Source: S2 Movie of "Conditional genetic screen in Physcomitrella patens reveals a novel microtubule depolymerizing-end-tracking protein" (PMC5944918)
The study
The authors screen the moss Physcomitrella patens for temperature-sensitive mutants with impaired growth, identify the gene affected in one of them (CLoG1, for Conditional Loss of Growth), and ask where its previously uncharacterized protein is found in living cells and what it does there.

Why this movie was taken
It is part of the description of where the protein is located, here in a dividing cell. One caulonemal cell (a type of moss filament cell) is filmed through mitosis and cytokinesis. The line has a wild-type background and carries two markers: CLoG1 fused at its C-terminus to mEGFP, driven by a constitutive promoter (green), and mCherry-alpha-tubulin, which incorporates into microtubules (red). Overlap of the two appears yellow. Single merged panel, laser scanning confocal microscopy. The printed clock (min:sec) runs from 00:00 to 21:04 over 455 frames, so about 2.8 s per frame. Scale bar 5 µm.

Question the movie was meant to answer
Where is CLoG1-mEGFP in a dividing cell compared with tubulin, and does its distribution change over time?

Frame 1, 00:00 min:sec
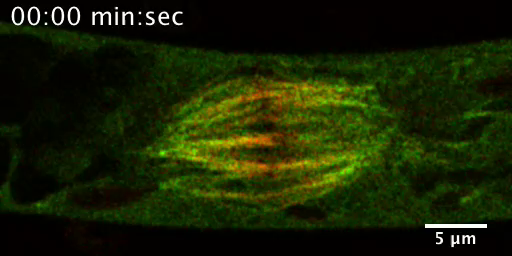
A caulonemal cell, part of the tip-growing filament system of moss, is in mitosis. Land plants such as this moss build the spindle without centrosomes: microtubules bundle into two antiparallel arrays, some attach to kinetochores, and the chromosomes are aligned and then pulled apart. The leftover midzone microtubules are normally remodelled into the phragmoplast, which guides vesicles to build the new cell plate. The experiment asks whether CLoG1-mEGFP follows these microtubules, and which part of them it favours as the array is rebuilt.

The cell already has a bipolar spindle about 20 µm long, with bundles converging toward two broad poles. Unlabelled dark gaps near the equator, where several bundles end or thin, are probably chromosomes, so this is most likely metaphase or close to it; no separation is visible. CLoG1 lies along the spindle fibres but not evenly: relative to tubulin it is richer toward the poles, while the fibre segments beside the equator are dominated by tubulin. That suggests a preference for the minus-end side of the half-spindles, though microtubule polarity is not marked here. A diffuse CLoG1 pool also fills the cytoplasm, perhaps partly because the promoter is constitutive, and faint CLoG1-rich strands extend outside the spindle.

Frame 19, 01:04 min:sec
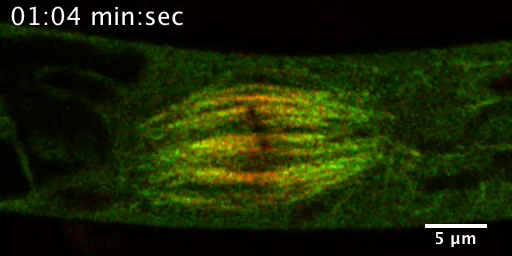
The spindle holds at metaphase: over about a minute it neither lengthens clearly nor splits at its equator, so sister chromatids have not visibly separated. The unlabelled gaps between bundles, scattered at first, now line up as a narrower, slightly tilted dark band across mid-spindle. Chromosomes are probably settling into a tighter plate, although a small focus shift could also sharpen it. Some bundles stop at this band, as kinetochore fibres would, while outer ones run past it and probably contain overlapping microtubules from both halves.

Individual bundles shift and merge while the overall shape persists, as expected of a steady-state array with rapid microtubule turnover. The pole that was pointed now looks more splayed, which fits loosely focused poles without centrosomes. CLoG1 keeps its pattern through this reshuffling: it coats the fibres toward both poles, while tubulin dominates where bundles cross the equator. This bias is therefore a stable feature of the metaphase spindle rather than a momentary one.

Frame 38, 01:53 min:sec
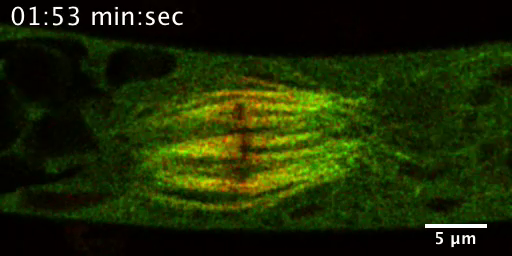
The chromosomes are probably completing their alignment. The unlabelled band at mid-spindle, slightly tilted at 01:04, gradually becomes a narrow, nearly straight line perpendicular to the spindle axis. Because it sharpens progressively, a momentary focus shift is a less likely cause, which strengthens the earlier reading of a tightening metaphase plate. Balanced kinetochore pulling and polar pushing could produce this, though neither kinetochores nor DNA is marked. The plate does not split and the half-spindles do not move apart, so anaphase has not visibly begun.

The equator drifts about 1 µm along the cell, suggesting that the spindle is held flexibly in the cytoplasm while large vacuoles shift beside one pole.

CLoG1 remains strongest on pole-side fibres and weaker relative to tubulin beside the plate. However, an outer bundle bowing around the plate carries CLoG1 along its visible length, so the equatorial bias is a relative reduction rather than complete exclusion.

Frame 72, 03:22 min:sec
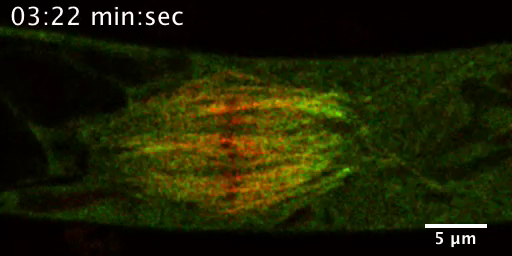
The cell is still in metaphase, but its spindle is being reorganised. Instead of a few thick bundles separated by clear gaps, the half-spindles now hold many finer, closely spaced fibres, and the spindle is about 1 µm wider at its middle without clearly lengthening. Microtubules have probably been added by branching nucleation or redistributed by bundles splaying apart, although a slightly different focal plane could contribute. The chromosome line stays single, so sister separation is not yet visible. It is less dark for tubulin, perhaps because more microtubules pass between the chromosomes, but just as poor in CLoG1 as before.

The equator drifts about another 1 µm in this interval, while the vacuoles beside the nearer pole now appear as a larger compartment crossed by thin cytoplasmic strands. The opposite pole looks blunt, with bundles ending at separate tips.

CLoG1 is strongest at those tips, whereas tubulin dominates around the plate. CLoG1 looks dimmer at 03:22 than just before, but spindle and cytoplasm dim together, so this is a brief imaging fluctuation rather than release from microtubules.

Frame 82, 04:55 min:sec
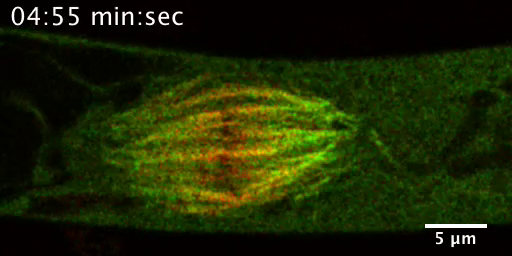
The cell is still in metaphase, and one half-spindle has focused its pole. The blunt pole facing away from the large vacuoles kept separate bundle tips until 03:45. The next 70 seconds were not recorded, so the change itself is not seen, but by 04:55 its bundles curve inward and nearly meet, while the opposite pole stays broad. Without centrosomes, minus-end-directed kinesins and crosslinkers probably gather the fibre ends, as kinesin-14 helps to do in Arabidopsis [PMC5371999]. The fine fibres have also coalesced into distinct bundles and the spindle is about 1 µm narrower at its middle, so the earlier splaying was reversible. The chromosome line remains single and its equator has almost stopped drifting, so anaphase has not visibly begun.

CLoG1 lies along the converging fibres and is strongest near the focused pole, while tubulin still dominates by the plate. Its balance with tubulin toward that pole is about the same as before, so packing the fibres together concentrates both proteins without clear extra CLoG1 recruitment. A short strand carrying CLoG1 beyond this pole is probably a cytoplasmic microtubule bundle.

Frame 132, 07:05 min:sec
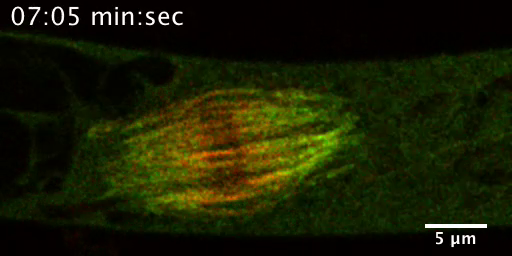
The cell has probably just entered anaphase. The chromosome line stays about 1.5 µm wide until about 06:25, reaches 2 µm by 06:44, and by 07:05 has become a dim, tubulin-dominated zone roughly 3 µm wide. Steady widening after minutes of stability fits loss of sister cohesion, with kinetochore fibres shortening and chromatids moving apart. DNA is unmarked and two separate chromatid sets cannot be made out, so a tilted plate or focal shift remains possible. The spindle has barely lengthened, so any early movement is mainly chromosome-to-pole.

CLoG1 is clearly depleted in the new zone, while tubulin persists in a few bundles crossing it, probably interzonal microtubules. CLoG1 stays on the half-spindle fibres, strongest toward the pole away from the large vacuoles, so the metaphase bias now appears as a wider gap.

The pole focusing noted at 04:55 was temporary: the fibre tips splayed by 05:39-06:00, then partly regathered, as expected of dynamic crosslinking without centrosomes. The CLoG1-bearing strand outside that pole lengthened by 05:15 and then disappeared, consistent with a short-lived cytoplasmic microtubule bundle.

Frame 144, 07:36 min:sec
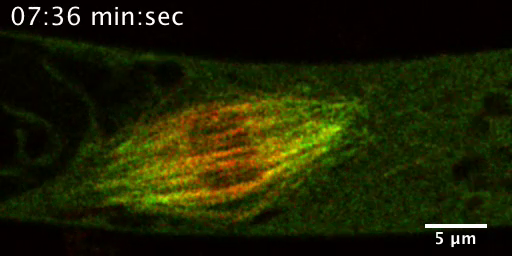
The cell is in anaphase, and its chromatids are probably being drawn poleward. The tubulin-dominated zone between the half-spindles widens steadily from about 3 µm to 5 µm in 31 seconds, with both edges moving outward. This sustained, two-sided spread makes the tilt or focus explanation at 07:05 less likely. The whole spindle barely lengthens, so shortening kinetochore fibres, rather than spindle elongation, probably account for most of it, at roughly 2 µm/min per side. The chromatids themselves remain unmarked.

Several straight tubulin bundles now span the gap, probably interzonal microtubules exposed as the chromatids leave. CLoG1 is sparse on them but persists up to the rather abrupt edges of the half-spindles, so its boundary moves outward with the fibre ends. It could favour kinetochore-fibre microtubules or avoid the antiparallel overlap; in other moss spindles, TPX2 proteins that leave the midzone are thought to bind antiparallel microtubules weakly [PMC9072379]. An outer bundle bowing around the equator still carries some CLoG1, so depletion is not total.

The vacuole-side pole narrows and tilts toward one side wall, perhaps displaced by the adjacent vacuoles.

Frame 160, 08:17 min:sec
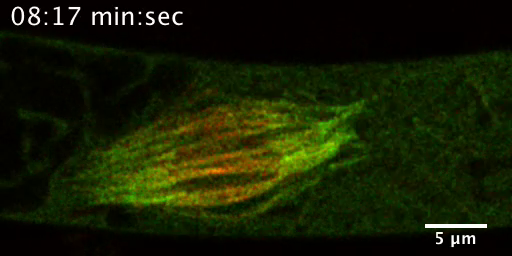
The cell is well into anaphase. The tubulin-dominated interzone widens steadily from about 5 µm to roughly 8 µm, close to the earlier 2 µm/min per side. The half-spindle facing away from the large vacuoles shortens to a compact wedge while its pole barely moves. This is direct support for kinetochore-fibre shortening as the main driver. The vacuole-side fibres reach at most about half a micrometre farther out, so spindle elongation is slight if it has begun.

Several parallel interzonal bundles resolve into fewer, clearer ones, probably by zippering and by loss of unstabilised microtubules. On the clearest bundle, tubulin is brightest in a short central stretch, perhaps where antiparallel plus ends overlap. CLoG1 is weakest there and rises along the flanks toward the chromatids. That favours exclusion from the overlap over a simple preference for kinetochore fibres, although overlap is unmarked.

CLoG1 remains strong in the shortened half-spindle, in step with its tubulin, so the compact wedge reflects fibres drawn together rather than clear extra loading. It also marks the splayed tips and short strands outside that pole. No phragmoplast is recognisable yet.

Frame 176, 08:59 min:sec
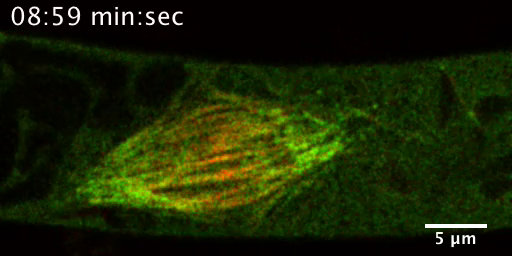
The cell is in late anaphase and is probably organising its spindle midzone, the likely precursor of the phragmoplast. At 08:17 one interzonal bundle stood out with a short, tubulin-bright centre. From about 08:38 several neighbouring bundles show one, roughly in register across the equator, while finer fibres fill the gaps and outer ones bow toward the side walls. Crosslinkers such as MAP65, which keeps the moss phragmoplast bipolar [PMC5371999], could be aligning these zones, with new nucleation adding fibres, though neither is labelled.

The interzone reaches roughly 11 µm, still widening at about 2 µm/min per side, yet overall length hardly changes: the vacuole-side fan gathers into a narrow tip that extends up to 1 µm, while the splayed ends opposite retract by a similar amount. Kinetochore-fibre shortening therefore still accounts for most of the separation.

CLoG1 stays concentrated on the shrinking pole-side fibres. It also rises by about 15% relative to the cytoplasm within the interzone, alongside a similar rise in tubulin, as if the new fibres carry some CLoG1. It remains weak relative to tubulin at each bright centre. Repetition across bundles strengthens the case for reduced binding at overlaps.

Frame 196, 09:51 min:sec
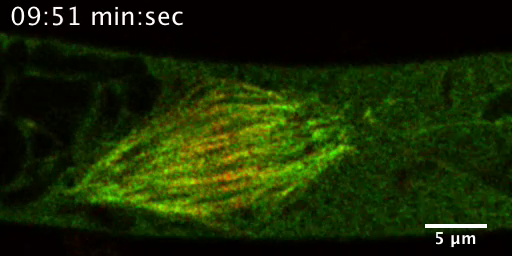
The cell is in late anaphase to early telophase: it is still separating its chromatids while converting its midzone into an early phragmoplast-like array. The inner edges of the two pole-side remnants move from about 11 µm to 14-15 µm apart, keeping the pace of roughly 2 µm/min per side. Overall length changes little, so marked spindle elongation remains unsupported. Both remnants lose about a fifth of their tubulin and CLoG1 together, as expected if kinetochore fibres are depolymerising. The remnant away from the vacuoles breaks into short CLoG1-bearing pieces around unlabelled gaps, probably chromatids.

Between them, CLoG1 becomes relatively stronger along the interzonal flanks. Its ratio to tubulin at the equator, compared with that at the ends of the array, rises gradually from about 0.4 to nearly 0.5, and the tubulin-biased zone narrows from about 11 µm to 8 µm. The remaining bias centres on short tubulin-rich segments in register. New flank microtubules may be adding CLoG1 binding sites while reduced binding persists at probable overlaps.

The sudden gain of CLoG1 at about 09:30 is not recruitment: cytoplasm and array brighten together by about a fifth.

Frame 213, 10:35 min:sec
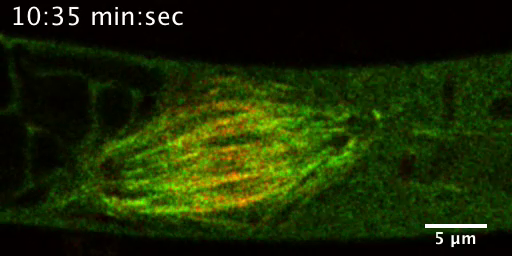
The cell is in early telophase and is dismantling the old pole on the vacuole side while keeping its midzone. At 09:51 fibres there still converged on a narrow tip. From about 10:07 an unlabelled gap opens behind them, and by 10:35 they end bluntly against it, 2-3 µm nearer the equator. At the opposite end the fibre tips barely move, but the unlabelled gap inside them becomes clearer and shifts 2-3 µm farther outward. Both gaps are probably chromatid masses, now about 19 µm apart and close to where the metaphase poles lay, though DNA is unmarked. The bright, tubulin-rich part of the array shortens toward the middle, leaving a more barrel-shaped array, probably because minus-end-side microtubules depolymerise while midzone microtubules are stabilised.

CLoG1 remains along the flanks up to these ends, so it does not require a focused pole. The equatorial tubulin bias changes little in width or strength, staying about 8 µm across, although the overall balance of the two markers flickers between frames. No cell plate is recognisable yet.

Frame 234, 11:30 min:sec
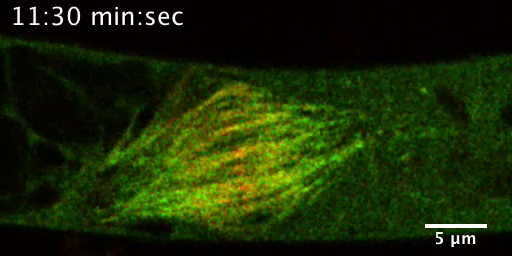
The cell is in telophase and is keeping its midzone array while the bundles begin to lean. Their average direction turns from about 10° off the cell's long axis at 10:35-10:45 to about 15° by 11:30, and outer fibres bend sharply at the equator near one side wall. This lean could anticipate the oblique cross walls typical of caulonemata [PMC7796084], but the equator itself is not clearly tilted, and the enlarging vacuolar space may be displacing that end.

The tubulin-biased zone does not clearly narrow. Tubulin-rich segments still lie roughly in register on neighbouring bundles, and the bias remains about 8-9 µm across, while its strength falls slightly as CLoG1 overlaps more with tubulin near the equator. New flank microtubules carrying CLoG1 could do this; shortening of the overlaps is not shown.

The barrel shape noted at 10:35 was transient: the vacuole-side gap blurs and fibres fan past it, some carrying CLoG1 along the vacuole margin. No cell plate is recognisable.

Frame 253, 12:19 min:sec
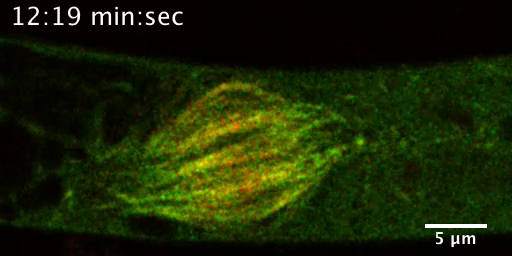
The cell is in telophase and is trimming the outer ends of its microtubule array while keeping the middle. By about 11:45-11:53 the fibres that fanned along the vacuole margin have faded, and from about 12:04 the longest bundle on the opposite side ends in short, CLoG1-bearing pieces. The array is becoming a more compact lens, still about 12 µm wide, probably because peripheral minus-end-side microtubules depolymerise while crosslinked midzone ones persist.

Inside it, fine fibres gather into thicker bundles separated by clear gaps, consistent with zippering. The bundles keep their new lean of about 16°, while the outer fibres' sharp equatorial bend relaxes into a smooth arc, so that kink was temporary.

CLoG1 still dominates toward the ends, but the two markers overlap over much of the bundles' central length. The equatorial deficit becomes weaker rather than narrower: the CLoG1-to-tubulin ratio at the middle reaches about two thirds of that at the ends. Trimming the CLoG1-rich ends probably contributes. No cell plate is recognisable.

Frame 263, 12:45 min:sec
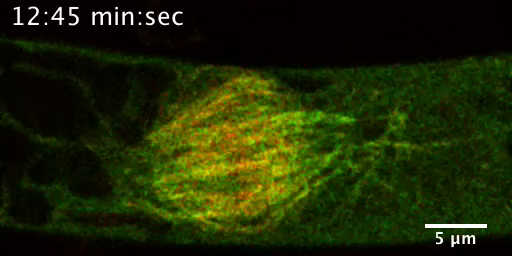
The cell is in telophase, but most of the sudden change seen here is a change of focal plane rather than of the array. Between 12:35 and 12:37, and again between 12:43 and 12:45, bundles, vacuole outlines and cytoplasmic features change together within single frames, too fast for microtubule growth. The new plane shows a denser array of fine, closely spaced fibres that almost reaches one side wall and ends more bluntly on the vacuole side. It is therefore likely to be a part of the array that already existed at another depth, and neither trimming nor lateral expansion is established by this step.

Beyond the end facing away from the vacuoles, the new plane contains short CLoG1-bearing strands that meet at a node beside small unlabelled gaps. They are probably cytoplasmic microtubules near the chromatids or reforming nucleus.

Tubulin still dominates patchy central segments, while CLoG1 is stronger toward both ends and along the outer strands. The bias is thus present at both depths, so it is not peculiar to one plane. No cell plate is recognisable.

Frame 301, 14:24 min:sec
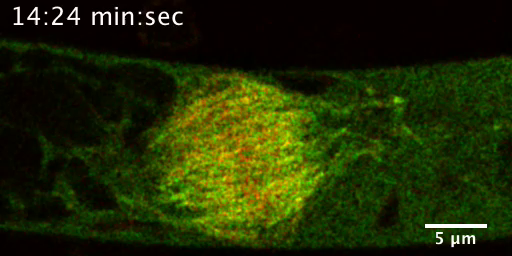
The cell is in telophase and is consolidating its midzone array into a dense early phragmoplast with blunt ends. Within the plane seen since 12:45, the gaps between separate bundles fill progressively, mostly by about 13:30-13:55, and many fine, closely packed fibres replace them while tubulin brightens slightly. Because this filling is gradual within one plane, it is likely to be real; microtubule branching, which sustains the moss phragmoplast through augmin [PMC5371999], and splaying of bundles probably contribute. The fibres also lean a little more, about 19-20° from the cell's long axis.

The long fibres facing away from the vacuoles shorten or thin, and by 14:08 that side has a clear edge. The dense array stays about 12 µm long and nearly spans the cell. Minus-end-side microtubules are probably depolymerising while new ones are added within the array.

Beyond this edge, CLoG1-bearing strands still meet at a node and curve around dim spaces, perhaps microtubules near the reforming nucleus.

CLoG1 now overlaps tubulin through most of the array but remains relatively stronger toward its ends. The equatorial deficit is weaker, at about 0.7 of the ratio there. No cell plate is recognisable.

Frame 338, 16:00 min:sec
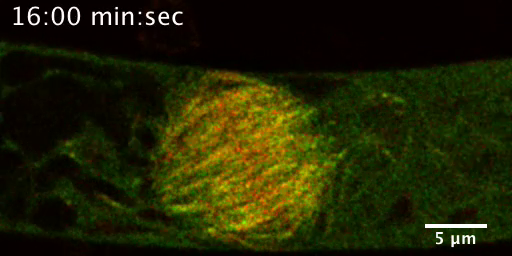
The cell is in telophase and is turning its early phragmoplast toward an oblique plane. The average fibre direction swings from about 19° to 26° off the cell's long axis, most of it after about 15:25, while the fibres keep their length of about 11.5 µm and the array still nearly spans the cell. Tightly packed fibres regather into distinct, oblique parallel bundles from about 15:29, probably by crosslinking. Microtubule growth and loss may be roughly balanced during this turn. Actin and myosin VIII help guide moss phragmoplasts [PMC4171706], but nothing here reports them.

Outside the array, away from the vacuoles, two long CLoG1-bearing strands still reach toward the node at 15:11. They shorten or fade by 15:45, leaving short arcs around dim spaces. The cell is probably dismantling these peripheral microtubules, though movement out of focus is possible.

Tubulin-rich patches recur in an irregular strip tilted roughly perpendicular to the bundles, which fits an oblique division plane. CLoG1 overlaps tubulin through the array but is generally stronger toward its ends. CLoG1's dimming at 16:00 also affects the cytoplasm, so it does not show release from microtubules. No cell plate is recognisable.

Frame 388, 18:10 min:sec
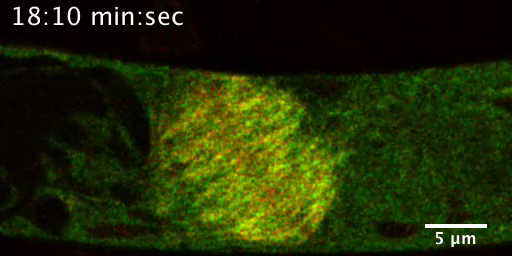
The cell is in telophase and continues to turn its phragmoplast toward an oblique plane. The average fibre direction moves from about 26° to 32° off the cell's long axis, and both faces become slanted: fibres on the vacuole side near one side wall thin from about 17:05, while the opposite face steps inward near the other wall. This supports the oblique division plane suggested at 16:00. Rotation of the array, selective loss and regrowth of microtubules, or both could produce it, although focus may contribute. Along their own direction the fibres shorten slightly, from about 11.5 µm to 10.5 µm. Long bundles, including one conspicuous at 16:44, give way to shorter, finer fibres, probably through continued turnover and nucleation.

Beyond the face away from the vacuoles, a CLoG1-bearing strand persists from 16:21 to 17:05, then fades, so clearing of peripheral microtubules was not complete at 16:00. By 17:49 a large, rounded vacuole borders the other face and may limit the space there.

CLoG1 keeps its overall balance with tubulin apart from flicker that the cytoplasm shares, and tubulin does not fade appreciably. Tubulin-rich patches remain near the equator, a weak but persistent bias. No cell plate is recognisable.

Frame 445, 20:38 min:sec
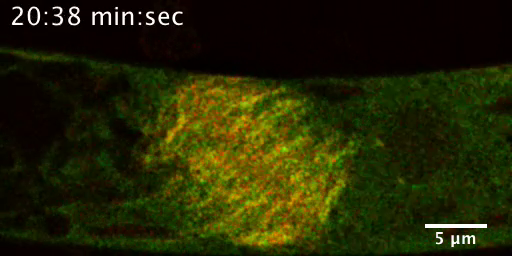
The cell is in telophase and has brought its phragmoplast to a steady oblique orientation. The fibres reach about 35-37° from the cell's long axis by about 18:35 and then hold close to it, while opposite corners, one on each face, stay thin and dense microtubules run diagonally between the side walls. The array also spreads slowly: it covers about 1 µm more of the cell's length, yet the fibres keep their own length of about 10.5 µm. The phragmoplast is therefore probably broadening along its oblique plane, as expected before it meets the side walls, although part of this could be focus. Neither a cell plate nor the central clearing expected of a maturing phragmoplast is recognisable.

Away from the vacuoles, a rounded dim zone about 5 µm across becomes clearer from about 19:49, with CLoG1-bearing strands beside it at 20:12. It is probably the reforming daughter nucleus, with CLoG1 largely excluded, though DNA is unmarked and focus may contribute. The large rounded vacuole at the other face loses its smooth outline by 18:34, so any confinement there was brief.

Tubulin-rich patches favour the oblique equator, but CLoG1 overlaps throughout. The weak equatorial bias is unchanged, and CLoG1's lower brightness at 20:38 is shared by the cytoplasm.

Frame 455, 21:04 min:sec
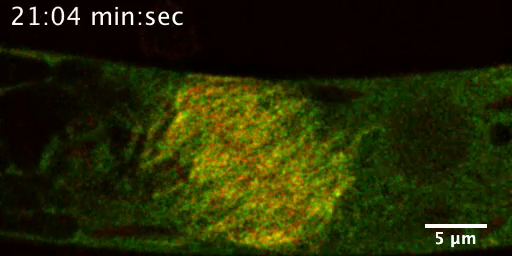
The cell ends the movie in telophase, with its early phragmoplast holding steady. Over these 26 seconds the array keeps its oblique orientation, with fibres still about 35° from the cell's long axis and about 10.5 µm long, and neither a cell plate nor central clearing is recognisable. Fine oblique parallel fibres are evident by 20:57-21:04. Microtubule turnover is probably balanced, with crosslinking preserving their alignment.

On the vacuole side, a few separate fibres persist beyond the dense face. Opposite, a CLoG1-bearing strand curves from the array toward the rounded dim zone, which remains in place as expected of a reforming nucleus. The phragmoplast may therefore still be linked to the nuclear region by peripheral microtubules.

The overall balance of CLoG1 and tubulin fluctuates from frame to frame in the cytoplasm as well as the array, so no redistribution is shown. CLoG1 remains on microtubules throughout this array, and its earlier strong depletion from the interzone has become only a weak equatorial reduction, at about three quarters of the ratio found toward the ends.

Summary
The moss cell builds and remodels its division apparatus without centrosomes, by bundling, turnover and selective loss of microtubules. From 00:00 to about 06:25 it holds a metaphase spindle whose chromosomes, seen only as unlabelled gaps, tighten into a line while the loosely gathered poles focus and splay (03:45-04:55 was not recorded).

By 07:05 it has probably entered anaphase. A CLoG1-poor interzone opens steadily, to about 11 µm by 08:59 and 14-15 µm by 09:51, while the spindle barely lengthens, so shortening kinetochore fibres probably draw the chromatids apart. Interzonal bundles persist with tubulin-rich centres, probably antiparallel overlaps.

From about 10:07 the cell dismantles pole-side fibres and later fills the midzone with fine microtubules, forming a dense early phragmoplast about 12 µm long by 14:24. An abrupt change at 12:45 is a focal shift. From about 11:00 the fibres turn progressively, from about 10° to 35° off the cell axis by 18:35, and the array then holds this slant and broadens slightly beside a probable reforming nucleus. No cell plate or central clearing is recognisable, so completion of cytokinesis is not shown.

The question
The movie answers this partly: association with microtubules and redistribution are clear, but the fine localisation is not. CLoG1 lies along spindle and phragmoplast microtubules throughout, with a diffuse cytoplasmic pool. In metaphase and early anaphase its ratio to tubulin at the equator is only about a third of that toward the poles. This deficit eases gradually, to about half by 09:51-10:35, 0.7 by 14:24 and 0.75 at 21:04, so in the phragmoplast the two overlap broadly with a weak equatorial bias. The sudden CLoG1 brightening at about 09:30 also affects the cytoplasm and is not recruitment; later swings in marker balance are likewise shared. One cell, a constitutive promoter and no polarity marker leave native levels, generality and plus- or minus-end preference unresolved.

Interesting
1. CLoG1 is reduced where interzonal microtubules probably overlap (08:17-09:51), much as some moss TPX2 proteins leave the midzone [PMC9072379]. Crosslinkers could block its binding, or it may prefer older, minus-end-side or shrinking microtubules; another movie of this line shows CLoG1 gathered at the end of a shortening interphase microtubule. The reduction is well supported; its cause is uncertain. Imaging endogenously tagged CLoG1 with MAP65 and EB1, then depleting MAP65, would test this.

2. The interzone widens at about 2 µm/min per side with little spindle elongation (07:05-09:51), suggesting that chromosome-to-pole movement dominates. Confidence is moderate, because DNA and kinetochores are unmarked. Tracking histone and kinetochore markers, with photoactivated tubulin to measure flux, would separate fibre shortening from elongation.

3. The phragmoplast turns oblique gradually: its fibres lean by 11:30, turn fastest between about 15:25 and 18:35, then hold at about 35°. Rotation of the whole array, local microtubule loss and regrowth, or vacuole crowding could align it with the oblique walls typical of caulonemata [PMC7796084]. The turn is clear in this plane; its cause is a guess. Three-dimensional imaging through plate formation, with vacuole and cell-plate markers, and perturbing actin or vacuoles, would test it.

